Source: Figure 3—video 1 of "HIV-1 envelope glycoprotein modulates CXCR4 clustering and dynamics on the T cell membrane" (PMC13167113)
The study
The authors use single-particle tracking in TIRF microscopy to examine how CXCR4 is organised and moves on the membrane of human T cells, with and without HIV-1 envelope protein or virus-like particles (VLPs).

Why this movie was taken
It is the no-VLP condition of a set of three (no VLPs, VLPs lacking envelope, VLPs carrying gp120). It shows a live Jurkat T cell that has endogenous CD4 but lacks endogenous CXCR4, transiently transfected with CXCR4-AcGFP, on a fibronectin-coated coverslip. The caption also says the cells were treated with DMSO. Green is CXCR4-AcGFP near the coverslip (evanescent field depth 90 nm); spots are receptor particles, which may hold one or more receptors. Single panel. Caption: acquired and displayed at 10.2 frames/s; methods: about 100 ms per frame, at 37 °C. The file repeats frames (750), and no clock is printed. Scale bar 3 µm.

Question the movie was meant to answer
How are CXCR4 particles distributed on the membrane of a cell not exposed to VLPs, how bright are they, and how, if at all, do they move?

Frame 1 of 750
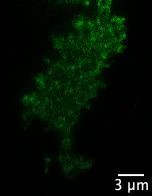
CXCR4 is a seven-helix G-protein-coupled receptor that guides T cells toward the chemokine CXCL12, and HIV-1 uses it as a co-receptor: gp120 first binds CD4, then engages CXCR4. In the plasma membrane, CXCR4 is known from other work to exist as monomers, dimers and larger nanoclusters, whose diffusion is shaped by the cortical actin skeleton and membrane lipids, and ligand binding can shift receptors into larger, slower assemblies. This Jurkat cell keeps its own CD4, but the only CXCR4 it carries is the AcGFP-tagged form. With no VLPs present, it supplies the baseline against which envelope-driven changes in particle size and mobility can be judged.

The cell is attached and well spread on fibronectin, probably through integrins, with a ragged, lobed margin and a narrow neck leading to a small adherent foot. CXCR4 occupies the whole contacting membrane as many small, mostly dim particles over a diffuse haze, with no single dominant cap. Signal is stronger in several marginal lobes and toward the broad end; this could mean more receptor, folded membrane, or closer contact within the 90 nm evanescent field. Many dim spots would fit small assemblies, but receptor number cannot be read by eye here, and mobility needs later frames.

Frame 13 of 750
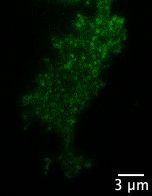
Over roughly 0.6 s (about six distinct exposures), the cell's footprint holds still while the CXCR4 pattern within it keeps changing. The lobes, neck and foot stay in place, so membrane spreading or retraction is not what rearranges the spots. Particles across the central membrane brighten, fade and reappear in slightly different places from one exposure to the next, and few can be followed by eye.

Lateral diffusion probably contributes: from published diffusion rates for CXCR4, a mobile particle would move only about 0.1–0.2 µm in this time, close to the size of a blurred spot. AcGFP blinking, small vertical membrane movements in the evanescent field, crowding and compression could produce the same flicker, so this is not yet evidence of free movement. The marginal lobes and broad end stay enriched even as their fine grain changes, which suggests they reflect lasting membrane contact or folding rather than fixed receptor clusters. No progressive build-up into large clusters is visible.

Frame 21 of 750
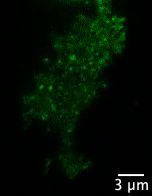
CXCR4 now shows more clearly as separate particles of unequal brightness: over about 0.4 s (roughly four distinct exposures), a few bright spots come to stand out among many dim ones. The brightest, in the central membrane, lies close to where a dimmer spot sat in the preceding exposures, and a pair appears in the side lobe. A small particle at the margin keeps nearly the same place while brightening, so at least some receptors seem slow or confined on this timescale, although most spots still cannot be linked.

Brightening this fast need not mean new receptor clustering. Particles may meet by chance, or membrane or a receptor-bearing vesicle may move about 60 nm closer to the coverslip, which would roughly double the signal in a 90 nm field. T-cell contacts studied elsewhere fluctuate vertically by about that much within 1 s (PMC4361759). The contrast of the central membrane as a whole does not rise, so a few sites changed rather than the whole surface. The outline holds, although one marginal lobe beside the broad end dims by about a quarter. The bright spots remain few and scattered, as might be expected of baseline heterogeneity without virus.

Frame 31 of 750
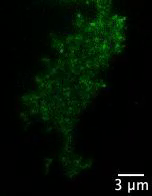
The bright CXCR4 spots of the preceding exposures prove short-lived, which weakens any reading of them as newly formed, stable clusters. Over about 0.5 s (roughly five distinct exposures), the brightest central particle first becomes dimmer and broader in nearly the same place, then is lost in the haze, and the side-lobe pair also disappears. Dimming in place argues against simple sideways travel; the particle may have dispersed, blinked or bleached, or moved deeper with its membrane or vesicle, though compression may exaggerate the fading.

In contrast, a particle at the tip of a small marginal protrusion stays within about a spot's width while its brightness fluctuates. Its receptors may be confined by the narrow membrane or tethered to cortical actin, but a steadily adherent tip that receptors pass through would look similar. Other bright spots now appear near the upper margins, so the heterogeneity shifts place without net accumulation, while the footprint is essentially unchanged.

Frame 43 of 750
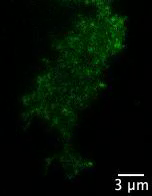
The cell begins to give up adherent membrane on the margin across from the small protrusion. Over about 0.6 s (six exposures), a CXCR4-bearing lobe beside the broad end loses about a quarter of its signal relative to the rest of the cell, and its edge starts to draw back by roughly 1 µm. That is probably too fast for simple actin-driven retraction, so the lobe is more likely peeling up out of the 90 nm evanescent field.

CXCR4 meanwhile keeps turning over in patches that stay adherent, most clearly at the small protrusion. Its tip particle fades almost to background, then a bright spot returns within roughly half a micrometre. That weakens my earlier suggestion of one tethered particle and gives more weight to a lasting membrane site that different receptors visit. However, blinking, or a tip lifting briefly, would look the same. The outer tip of the foot shows a similar pattern: a spot brightens, dims and brightens again.

A side-lobe particle holds its place for about two exposures before it can no longer be linked. The rest of the outline is largely unchanged, and no large cluster accumulates.

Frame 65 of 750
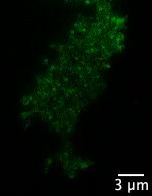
The withdrawing lobe now loses its contact. Within about 0.5 s of this 1.1 s interval (11 exposures), its CXCR4 signal drops nearly to background, the edge ends more than 1.5 µm inside its earlier position, and only a thin process still touches down there. A second lobe nearer the broad end also fades to about half its starting level. Loss of close contact explains this better than receptor leaving a membrane that stays flat.

At the tip of the marginal protrusion, receptor first brightens, then fades, and is lost by the end, although faint membrane signal still marks the margin there. The site holds bright receptor for only part of a second at a time, which tempers my earlier idea of a lasting hot spot. Receptors may disperse, the tip may lift slightly, or AcGFP may blink or bleach.

At the broad end, the brightest signal shifts from the lower to the outer corner, nearly 3 µm away, within about 0.4 s, and the outer corner then stays enriched with a changing shape. That is too far for one diffusing CXCR4 particle, so different receptors or a local change in membrane contact probably explain it. Individual tracks still cannot be followed reliably.

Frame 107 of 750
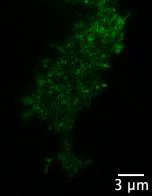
CXCR4-bearing membrane at the outer corner of the broad end now projects as a thin spike about 1 µm long. It grows from a stub over about 2 s, with some flicker. This is probably a filopodium or retraction fibre driven or held by actin, though an existing process settling into the evanescent field would look the same. CXCR4 also traces a thin process beside the foot as a more continuous strand.

The flank protrusion regains a tip spot soon after the interval begins. The spot then recurs within about 0.2 µm of one place for nearly 2 s, flickering but brighter toward the end. I therefore discounted its persistence too soon. A particle diffusing freely at published rates (about 0.017 µm²/s, PMC9315926) would typically spread about 0.35 µm in that time, so slow or trapped receptors are possible, but a lasting contact that different receptors visit would also fit.

In contrast, a bright central particle stands out in two sampled exposures about 0.35 s apart, then is lost. The lower corner of the broad end brightens again while one arm of the foot dims, so CXCR4 signal keeps shifting without one dominant cluster.

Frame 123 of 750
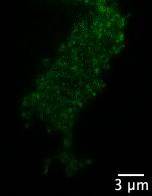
CXCR4 now shows its two behaviours side by side: patches that last for fractions of a second and one site that holds its place. Over about 0.8 s (eight exposures), the broad bright patches at the broad end are lost within roughly 0.1-0.2 s, leaving a finer, more even grain of particles. Loss that fast and local is not simple photobleaching; small membrane movements in the evanescent field, receptor dispersal or compression could each explain it. The brightest marginal signal near the lower corner also jumps by more than 1 µm between neighbouring exposures, too far for one diffusing receptor.

In contrast, the marginal particle on the flank stays within about 0.2 µm while dimming, brightening and dimming again. By itself 0.8 s proves little, because a CXCR4 particle moving at published rates would travel only about 0.2 µm (from about 0.017 µm²/s, PMC9315926). Together with the preceding 2 s at the same place, it favours confinement or a lasting contact site. The spike and the strand beside the foot persist, whereas the thin process left by the lost lobe fades. No cluster accumulates.

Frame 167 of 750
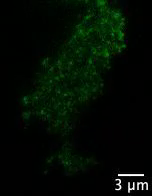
CXCR4 regains its patchy arrangement over about 2.2 s (some 22 distinct exposures), so the even grain at the broad end was a passing state. Receptor-rich patches come back along the border between the broad end and the central membrane, one recurring within about 1 µm through the second half of the interval. Slow or crowded receptors could explain this, but so could a ruffle or contact that different receptors visit; compression probably exaggerates the brightest blocks.

The flank particle that had held its place flickers for about another second and is no longer distinct by the end, so its confinement, if real, lasted a few seconds at most. The outer-corner spike also fades from view, probably by retracting or lifting beyond the evanescent field.

The foot changes too. Its outer arm first dims, then in the last 0.3 s sends a faint taper more than half a micrometre farther out. A new filopodium-like tip, or an existing one settling onto the fibronectin, would both fit. CXCR4 beside the foot now appears as separate spots, although the process itself stays in place. Two patches at the side lobe's tips end brighter, the main outline holds, and no single cluster dominates.

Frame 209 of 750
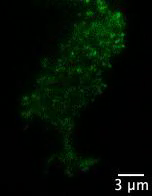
The foot widens its hold, and CXCR4 signal strengthens at both ends of the cell. Over about 2.1 s (21 distinct exposures), the foot's outer arm first lengthens by a further 0.4 µm or so within about 0.3 s. With its outline then steady, it brightens into a patch about 2 µm long, mostly in the last second, while the neck becomes easier to see. Extension followed by filling suggests that the tip touches down first and the membrane behind it then settles closer to the fibronectin, although receptors arriving along the neck could add to it. The outer corner of the broad end also brightens from about mid-interval, whereas its border patches disperse within the first 0.35 s.

I wrote off the flank site too soon: two marginal spots there keep returning within about 0.4 µm of their starting places. Slow receptors or lasting contacts visited by different receptors remain possible. The bright central particles at the end have no clear precursors 0.35 s earlier, and compression may exaggerate them, so they are not evidence of stable clusters.

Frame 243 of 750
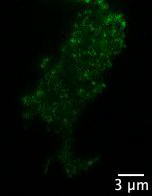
CXCR4 keeps sampling contacts of very different lifetimes. Over about 1.7 s (17 distinct exposures), the foot's outer arm loses its bright patch gradually over the first 0.7 s, although its extended, tapered outline stays. The build-up I noted there was therefore brief, while the tip's reach lasted: the membrane may have lifted slightly or receptors dispersed. The bright central particles vanish faster, within an exposure or two, along with those at the lower corner.

In contrast, the outer corner is enriched throughout. Its signal climbs further for about 1 s, then eases, ending as an irregular, curved band. The flank site also brightens within 0.3 s, dims late on, then returns within about 0.5 µm with other spots lined up just inboard. That favours a lasting contact visited by changing receptors, though slow particles that blink or shift in depth would also fit.

Late in the interval, a central spot recurs within about 0.5 µm over roughly 0.5 s, compatible with slow diffusion, but its identity between exposures is unproven. The main outline holds, without growth of a dominant cluster.

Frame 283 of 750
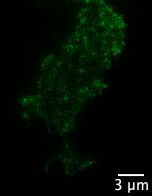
CXCR4-bearing membrane gains ground on the margin opposite the flank protrusion. Over about 2 s (20 distinct exposures), a small knob there, separated from the cell body by a dark gap, brightens at its edges and the gap fills, so that by the end it forms a continuous lobe. Membrane settling onto fibronectin between an existing tip and the body probably explains this, though local spreading would look similar.

On the flank, CXCR4 keeps returning to the protrusion's tip. It fades within the first 0.7 s, brightens again by about 1 s, and ends with receptor extending inboard as a patch roughly 1 µm long. Recovery at the same membrane feature favours a lasting contact site, but it does not show that the same receptors return.

At the lower corner of the broad end, a bright spot recurs within about 0.5 µm during the last 0.7 s and becomes a broader patch. The neck fades unevenly, ending with a weak stretch beside the cell body. It has probably lifted slightly rather than severed, since the foot stays in place. The outer corner remains enriched, yet no cluster grows to dominate.

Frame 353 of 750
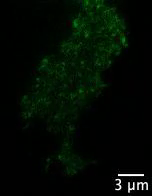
CXCR4 shifts among margin contacts again, and the neck shows that the membrane bridge was never lost. Over about 3.4 s (35 distinct exposures), its weak stretch recovers only partly in the first second and regains most of its earlier level near the end, when it is continuous with the cell body. A slow return supports membrane lifting and resettling rather than severing. The foot's outer arm fades, returns and fades again without much loss of length, as would be expected if small height changes or receptor turnover modulate a lasting contact.

At the flank protrusion, receptor disperses within about 0.6 s and mostly stays weak, but the thin tip persists. A small marginal bulge just below the broad end's lower corner carries signal in nearly the same place throughout. A dim interior particle also recurs within about 0.3 µm over the last 0.6 s, possibly a slow one, though its identity is unproven.

The outer corner dims in that time as bright spots appear on both margins of the broad end. Compression exaggerates these, so they are not evidence of new clustering.

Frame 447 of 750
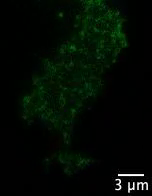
A CXCR4-bearing structure now lies beyond the cell's margin. About 2 µm off the broad end, a spot is first faint roughly 2.3 s into this 4.6 s interval (47 distinct exposures). About 1 s later it jumps by nearly half a micrometre toward the cell and brightens there. With no VLPs added, it is probably the tip of a protrusion touching the fibronectin, with its shaft above the evanescent field; T-cell protrusion tips elsewhere mostly stay put but make occasional shifts of a few tenths of a micrometre (PMC4361759). A shed vesicle or membrane fragment carrying tagged receptor is also possible.

The lobe opposite the flank protrusion draws in. Its outer edge loses more than half its signal, mostly within the first 3 s, and retreats by nearly half a micrometre, while a bright spot inside it comes and goes. A patch on the border beside the broad end also comes and goes. The flank protrusion's tip remains visible through about 3.5 s, then is lost, by retraction or lifting. The neck now fades beside the foot rather than beside the cell body, so its contact height probably varies along its length while the foot stays attached. No dominant cluster forms.

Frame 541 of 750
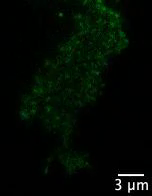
CXCR4 outlines several contacts that change hands within seconds, while the spot beyond the margin proves anchored. Over about 4.6 s (47 distinct exposures), that spot stays within about a spot's width, dips to roughly half its brightness for about 1.5 s, then recovers. A protrusion tip held against fibronectin at a varying height, or a stuck vesicle with blinking AcGFP, would fit; a drifting fragment is now less likely.

The foot exchanges one process for another. The thin end of its outer arm loosens and fades by about 2 s. Within 0.3 s a new process, about 1 µm long, appears at a different angle from nearly the same corner. The same tip may have swung and re-attached, but a separate process touching down cannot be excluded. The marginal bulge below the broad end's lower corner loses its contact at about 1 s.

Along the border opposite the flank, CXCR4 forms a row of spots about 2 µm long at roughly 1.5 s, which is gone by 2.3 s, probably a brief ruffle or edge contact. The broad end turns evenly grained at the same time, then its outer rim is enriched again within about 0.8 s. The flank tip stays mostly empty. The neck stays continuous, brightening and dimming slightly in parts. No dominant cluster develops.

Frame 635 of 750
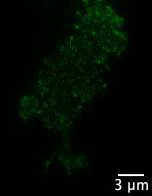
The flank protrusion comes back and lengthens. Over about 4.6 s (47 distinct exposures), bright CXCR4 returns to its tip within about 0.4 s, after the site had been mostly empty for several seconds. At about 3-4 s receptor extends inboard as a patch, and the tip then reaches about half a micrometre farther out. A filopodium growing by actin assembly, or an existing tip settling into the evanescent field, would both fit. A second marginal spot nearer the broad end recurs alongside it, and the lower corner of the broad end bulges outward by about 0.3 µm from roughly 1 s onward. The margin on this side is therefore gaining contact.

The spot beyond the broad end holds for 0.8 s, is dimmer and flickering from about 1.4 s, and is lost by about 3 s without returning. Its protrusion probably lifted or retracted, although a stuck vesicle could have bleached or detached.

Receptor gathers where the neck joins the cell body at about 2.3-3.9 s, then disperses, while side-lobe signal moves from the lower to the upper tip, nearly 2 µm, probably through changing membrane contact. The thin process beside the foot remains. Interior particles still turn over quickly, and no dominant cluster forms.

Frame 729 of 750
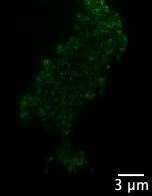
CXCR4 remains spread as many unequal particles over an outline that changes little here, with longer-lived signal at a few edge contacts. Over about 4.6 s (47 distinct exposures), receptor concentrates near the outer corner and along the rim of the broad end at about 3.1-3.8 s, then is dispersed by the end. Membrane settling and lifting at that edge probably explains this better than a stable receptor cluster.

On the lobe opposite the flank protrusion, a marginal spot recurs within about 0.3 µm over the last 1.5 s. A small process below the broad end's lower corner carries receptor from about 0.8 s onward. Slow receptors or anchored membrane visited by new ones would fit both. The lengthened flank protrusion withdraws by about half a micrometre, its tip becoming indistinct by 2.3 s. Spots then recur beside its base, and receptor ends there as a marginal streak about 1.5 µm long.

The neck brightens beside the foot for about 2.5 s and then dims, while its stretch near the cell body stays weak, so membrane height probably still varies along it. The foot stays attached. Without VLPs, no dominant cluster forms, but sparse sampling cannot yield diffusion rates or receptor numbers.

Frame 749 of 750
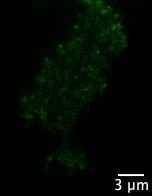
CXCR4 now shows small particles that stay put while larger bright patches around them change. Over about 1 s (10 distinct exposures), two marginal spots on the side opposite the flank protrusion keep returning within about 0.3 µm, although both fade at times, and an interior particle recurs within a similar distance over the last 0.5 s. Slow or confined receptors, perhaps held by cortical actin, would fit, as would fixed contacts visited by different receptors.

At the flank, the marginal streak gives way to a spot within 0.15 s, which almost disappears, then brightens about 0.7 µm nearer the neck and stays there for the last 0.35 s. The contact persists, but the spot need not be the same particle. The lower corner of the broad end turns from fine grain to a patch in those same final exposures, faster than diffusion could gather receptors over 2 µm, so membrane settling is more likely. The small process below it fades. The baseline therefore ends without a dominant cluster.

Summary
CXCR4 sits in a T-cell membrane that touches fibronectin unevenly, so its TIRF signal depends on both receptor position and membrane height. Over about 37 s, CXCR4 stayed scattered as many unequal particles over a haze. Interior particles usually lasted only fractions of a second. Patches at the broad end came and went faster than diffusion could gather receptors over micrometres, so membrane settling and lifting probably contributed.

The area of contact stayed nearly constant, but its edge did not. A lobe opposite the flank lost contact at about 2-2.5 s, moving the edge in by more than 1.5 µm, and another formed there at about 12-14 s. The foot's outer arm reached about 1 µm farther at 8 s and lost that tip at about 24 s, when a process appeared at a new angle. The flank protrusion lost its bright tip at about 21-27 s, then lengthened by half a micrometre near 30 s. A spot beyond the margin lasted from about 20 to 29 s. Overall signal fell by about 20% in 6 s and 40% by the end, probably mainly by bleaching. No dominant cluster formed.

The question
This movie answers it partly. CXCR4 particles cover the whole adherent membrane unevenly, with enrichment at the broad end and margins (frames 1, 209, 749). Most look dim, with a few brighter ones (frames 43, 209). That fits the mainly monomers and dimers reported for unstimulated cells (PMC11383527), but haze, membrane height, bleaching and compression prevent counting receptors here. Most positions change between exposures. The brightest spots can be linked from one exposure to the next about three times more often than chance, a few for 1-2 s. Published work finds most particles mobile at about 0.017 µm²/s and about 17% immobile (PMC9315926). Such motion covers only about 0.2 µm in 0.8 s, so brief recurrence (frames 107-123) is not evidence of confinement; the flank tip's stay from about frame 71 to 129 is stronger. Diffusion rates and mobile fractions need the raw data. The VLP movies each show one cell of different shape and brightness, so comparing them by eye would not show a VLP effect.

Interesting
First, CXCR4 repeatedly returns to the flank site, after gaps of up to several seconds. This could be an actin-supported contact visited by changing receptors, or slow receptors. I am fairly sure that the site recurs, but not why. Imaging CXCR4 with a membrane dye and labelled actin, then bleaching the site, would test whether new receptors enter.

Second, contact is gained and lost in sudden steps of about 1 µm at the lobe and foot arm, within about a second. I think membrane peels off and touches down, with CXCR4 merely reporting contact. T-cell contacts elsewhere fluctuate vertically by about 67 nm within 1 s (PMC4361759), enough to double or halve this signal. I am moderately confident. Variable-angle TIRF would measure height, and blocking integrins or myosin II would test what holds the membrane.

Third, the spot about 2 µm outside the margin jumped nearly half a micrometre, held its place, then vanished. In the companion movie with envelope-free VLPs, a similar isolated spot is later joined to its cell by a visible shaft, so I favour a protrusion tip with an unseen shaft. A vesicle stuck to fibronectin remains possible. Combined TIRF and epifluorescence with a membrane dye would reveal a shaft if there is one.

